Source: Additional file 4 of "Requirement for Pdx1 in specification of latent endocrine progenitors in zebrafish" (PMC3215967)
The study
The authors use morpholino knockdown of the transcription factors pdx1 and hb9, fluorescent transgenic lines and live imaging to study how endocrine (hormone-producing) cells of the zebrafish pancreas form.

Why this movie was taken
It is part of the basic description of the TgBAC(NeuroD:EGFP)nl1 reporter line, in which EGFP (green) is placed under control of the NeuroD gene; NeuroD is expressed in early precursors of endocrine cells and also in the nervous system. EGFP is stable, so it can persist after NeuroD itself is switched off. No morpholino or drug is mentioned for this embryo. Single panel: green is EGFP; the grey background appears to be the bright-field image. Confocal time-lapse of a living embryo mounted dorsal side up, dorsal view, anterior to the left. Filming starts at 19 h post fertilization, with one confocal stack every 15 min; 26 frames. No clock or scale bar is seen in the frames checked.

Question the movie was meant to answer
Where are the EGFP-labelled cells, and how do their positions and arrangement behave over time?

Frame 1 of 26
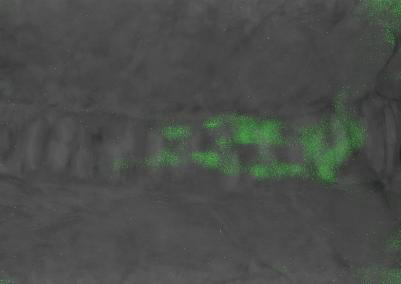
The endocrine pancreas is being assembled here from precursors in the medial endoderm, which lies between the notochord and the yolk and at this age is gathering from a thin sheet into a midline rod (PMC5450312). From other work in zebrafish, these precursors arise on both sides of the midline, switch on NeuroD, a bHLH transcription factor of the endocrine programme, and begin making insulin from about 15 h. They then gather into one dorsal islet by about 24 h (PMC3710974). Retinoic acid and Notch signalling help set where and how many form, while Pdx1 and Hb9 act in their specification and differentiation. EGFP marks cells that have used the NeuroD gene and, being stable, lets them be followed afterwards. The movie asks how these cells rearrange.

At 19 h the labelled population is still spread out along the axis, within the width of the notochord, whose stacked cells show as transverse bands. Anteriorly, sparse, fainter cells form two broken rows with an unlabelled gap between them; posteriorly, the groups are larger and brighter, and the hindmost bridges the midline. Convergence is therefore probably under way but incomplete, though one frame cannot show movement. Individual cells are not resolved, and some signal could come from overlying neurons. The diffuse peripheral patches lie away from the axis and may be yolk autofluorescence.

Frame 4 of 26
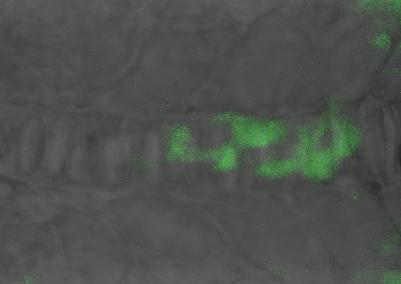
The precursors are now visibly converging, with the scattered anterior cells gathering toward the midline and backward within 45 min. The foremost pair of right and left groups has joined into a single faint cluster by about 30 min. Just behind it, the loose groups of the left row and midline have consolidated into a rounder, brighter cluster that nearly touches the large right-hand group. The faint leading cells have moved posteriorly by about a third of the notochord's width, while the notochord bands shift only slightly and in the opposite direction, toward the head, so drift does not explain this. The hindmost mass holds its place and still encloses unlabelled space, as the left posterior row becomes more continuous with it.

Such movement favours migrating endocrine precursors over fixed overlying neurons. In zebrafish larvae, PI3K-dependent motility and fine protrusions draw cells of the later, secondary islets together (PMC5818004); similar behaviour may operate in this first islet, but that study does not show it. Local brightening may reflect packing or EGFP build-up, and overlap in depth could exaggerate the contacts.

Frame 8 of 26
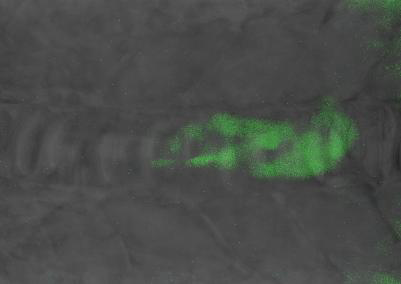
The precursors are joining into a connected network, with right and left groups linking across the midline before they compact. Over this hour, the large right-hand group has become continuous with the left posterior row and hindmost mass, through a faint bridge that thickened by about 30-45 min and left a small unlabelled gap. The hindmost mass stays in place, so the assembly grows mainly by recruitment from the front.

The anterior junction reported earlier was temporary: that cluster has separated into a loose right-hand arc and an elongated left-hand piece, which now tapers into the rounder cluster behind it. The faint leading cells brighten and advance backward, while the right group's front tip rounds up. Such stretching and partner exchange suggest active crawling with reversible adhesion, probably through protrusions and cadherin contacts, though these are not resolved. The bridge could instead be newly labelled cells or cells at overlapping depths. The unlabelled gaps may hold NeuroD-negative endoderm, but the frames cannot identify it.

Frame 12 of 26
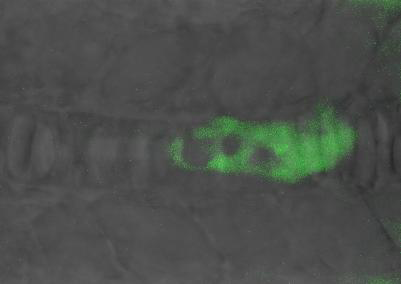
The precursors are pulling in their anterior end and sealing the remaining breaks, turning two partly joined rows into one continuous meshwork. The stretched left-hand group behaves like cells retracting a leading or trailing process. It shortens backward and rounds up within about 30 min, while a bridge ties it to the posterior left row and a second link to the right row closes around a round unlabelled gap. The foremost cells also move back mostly in that first half hour, then stall and gather into a crescent joined to the left cluster by a faint thread. The hindmost mass stays put, so shortening still comes from the front.

Stalling as contacts multiply would fit adhesion restraining motile cells, though tension in the mesh is a guess. The two posterior gaps persist and stay well defined, so they are probably occupied, perhaps by NeuroD-negative endoderm; fluid-filled spaces or cells at another depth remain possible. The bands across the rear mass align with the notochord pattern and should not be read as cell borders.

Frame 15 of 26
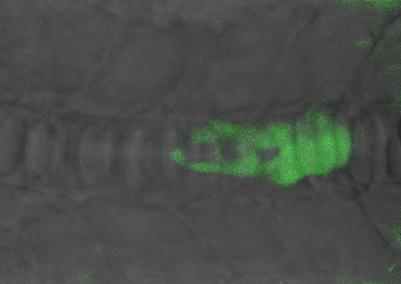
The precursors are now compacting from the rear while the front of the meshwork keeps rearranging. The posterior gap shrinks steadily over 45 min from a broad oval to a narrow wedge about half its former area as labelled cells close in around it, and the mass behind becomes a more continuous block. Its right-hand bulge draws in slightly, whereas the left shoulder rounds up. If NeuroD-negative cells filled that gap, they are probably being squeezed out or covered, or are starting to express the reporter.

At the front, the crescent rounds into a compact spot within about 30 min, briefly loses its visible link to the left row, then regains contact as that row extends forward. The bright left cluster has spread into a thin strand, with more signal toward its rear, suggesting that cells are elongating or sliding along it. The cross-link ahead of the anterior gap fades, so the closure I described earlier is not stable. Remodelling of adhesions probably continues here, although changing depth could mimic it. The leading spot barely closes on the rear mass, but it does not ride with the notochord above it, which slides headward by about a tenth of its own width. From other work, vacuolating notochord cells expand and lengthen the axis (PMC8327291), so the precursors are probably holding position under a stretching notochord.

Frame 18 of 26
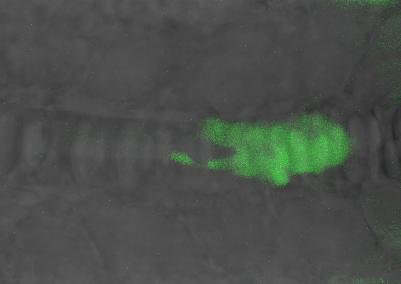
The precursors are consolidating into a continuous, more islet-like mass by about 23 h, while one group at the front lags behind. Labelled cells close the posterior gap progressively, and it disappears in the last 15 min. Because the gap stayed dark as its borders moved inward, cells closing in or sliding over it seem likelier than gap cells switching on the reporter.

The anterior gap loses its front border as the forked tip of the right row draws back into one blunt lobe, leaving a notch open toward the head. The posterior right bulge also sinks into the mass and the left shoulder narrows, as if the cluster were rounding up through cell-cell adhesion, perhaps with cortical tension.

The leading cells stretch backward and briefly form a continuous strand with the left row, which then thins to a barely visible thread. Their front end stays where it was, but as a group they gain a little ground, about a tenth of a notochord width toward the rear mass and slightly more against the notochord, which keeps sliding headward. Whether the brief attachment helped to pull them is unknown. The thread could be a thin process or cells out of focus.

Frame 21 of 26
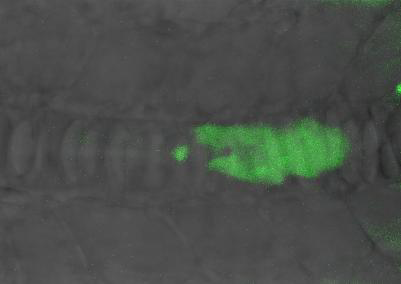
The precursors are still remodelling their front at about 24 h, so the main mass stays together without yet becoming a smooth, rounded islet. The left row's narrow finger thickens into a broad wedge, mostly between 30 and 15 min ago, as the right lobe tapers and reaches slightly forward. Together they narrow the notch between them to a small gap. Labelled cells are probably moving into these arms and spreading toward each other across the midline. A dimmer centre appears behind the gap, its signal falling by about a quarter while nearby cells brighten; cells leaving the centre for the arms or a change of depth could explain it, as the notochord view also shifts.

The leading cells lose their thread within 15 min, round up, then change their long axis while edging toward the midline. Such shape changes fit live, motile cells that have let go of a weak contact. They come no closer to the rear mass, yet they are not simply carried along, because the notochord above them slides headward by a little over a tenth of its width. The rear mass barely moves, consistent with its role as the stable anchor for assembly.

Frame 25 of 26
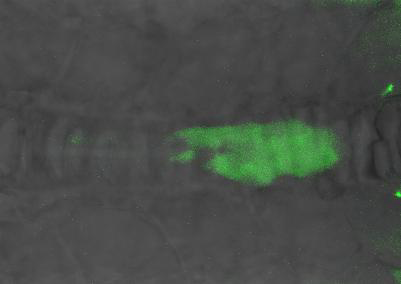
The stragglers have made contact with the main cluster and are being drawn back to it by about 25 h. The leading cells elongate toward the right row within 15 min and a thin bridge joins them, which then persists. For most of the hour they gain little, but in the last 15 min the bridge shortens and becomes stronger as they move back sharply. Over the whole hour they come about a quarter of a notochord width closer to the rear mass. Attachment to the right row, after the left-row thread failed, fits exploratory contact by motile cells; shortening of the bridge as they move suggests pulling but does not prove it.

The right row meanwhile lengthens into a tapering, frayed tip. This tip only keeps pace with the notochord, which slides headward by about a quarter of its width, so it may be carried or stretched as well as reaching out. The left arm blunts instead of advancing, leaving the small gap open. Behind it, the dim centre partly fills in and the right bulge flattens, consistent with continued compaction, though changing depth could contribute. The rear mass moves with the notochord beside it, so it remains the anchor.

A faint spot well ahead of the cluster brightens without sliding as far as the notochord, so it may be a newly labelled cell in the endoderm, though a neuron is possible. The bright spots flanking the axis farther back could also be neurons; they do not join the cluster.

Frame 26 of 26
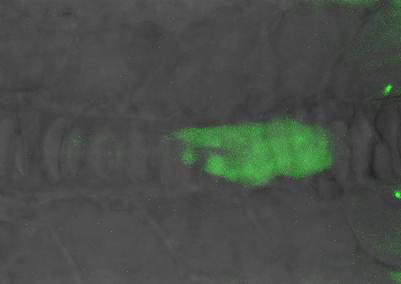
The straggling precursors are being drawn into the cluster. In these last 15 min, the leading cells retract their headward extension, round up and move backward, while the main mass shifts slightly headward. The space separating them from the left arm therefore narrows from both sides. The link to the right row persists and is slightly stronger, so this contact has lasted for about an hour, longer than those seen with the left row's forward strand. Retraction of the far end with contact at the near side fits crawling or adhesive pulling, though the force is not measured. The left arm's tip rounds into a compact lobe but does not close the small gap.

By about 25 h, cells that began as scattered bilateral groups form one midline cluster, still elongated and forked in front. Assembly has worked by recruiting cells from the front to a stable posterior core, through contacts that repeatedly form and break before one holds. Stable EGFP shows their lineage history, but not whether they still express NeuroD or already make hormones.

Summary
The zebrafish endocrine pancreas forms as NeuroD-lineage precursors, specified on both sides of the midline, gather into one islet. At 19 h, the labelled cells form broken bilateral rows in front of denser posterior groups. By 19.75 h, the front cells have moved backward and toward the midline, and by 20.75 h the right and posterior left groups are linked around unlabelled gaps. Between 21.75 and 22.5 h, contacts at the front form and break while the posterior gap narrows. It closes by about 23.25 h. At 24 h, one front group is detached, and the main mass is forked, with a dimmer centre. From 24.25 h that group is linked to the right row, and after 24.75 h it moves back sharply while the dim centre partly fills.

The notochord above slides headward and stretches throughout, as expected if its cells are expanding (PMC8327291). The rear mass moves only with the notochord beside it, whereas the leading cells come about one and a half notochord widths closer to that mass, so assembly proceeds mainly by recruitment from the front. Active crawling and reversible adhesion probably drive this; in zebrafish larvae, PI3K-dependent motility and protrusions gather secondary islet cells (PMC5818004), but their role in this first islet is not shown here. Total EGFP signal nearly doubles by about 24 h while the bright-field image stays steady, so reporter is probably still accumulating as cells gather.

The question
The labelled cells lie along the midline, within about the width of the notochord and, given known anatomy, probably in the endoderm beneath it. They begin as scattered bilateral groups (frame 1), become a network with gaps (frames 8 and 15), and end as a compact but elongated, forked cluster (frames 21 and 26). The anterior cells move most, and the rear anchors the assembly. The movie answers the question clearly for groups of cells but only partly for individual cells, which cannot be tracked or placed in depth. It cannot show current NeuroD expression or hormone production. The posterior bright spots, one at the edge in frame 21 and a pair in frame 26, stay separate and may be neurons. A faint spot ahead of the cluster, brightening after about 23.5 h, also stays separate.

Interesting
1. The labelled domain shortens by about a third without clearly widening, although the notochord above it lengthens by about a tenth. Cells may fill gaps and stack in depth, as opposed to simply spreading sideways. I am confident of the shortening and unsure of the stacking. Three-dimensional tracking with a nuclear marker, corrected for notochord movement, would test it.

2. The front group gains and loses contacts with the left row, then makes a link to the right row that lasts about an hour and shortens as the group moves back. Its cells may test partners through protrusions and adhesion. I am confident about its changing position, moderately so about contact, and unsure about pulling. Membrane labelling, cadherin imaging, mosaic PI3K inhibition and laser cutting of a link would separate these possibilities.

3. The posterior gap stays dark while its borders close inward. NeuroD-negative cells may be displaced or covered, or a fluid space may collapse. Closure is well supported, but the gap's contents are unknown. A second reporter for all endoderm, with finer depth sampling, would identify them and show whether any cells there switch on NeuroD.

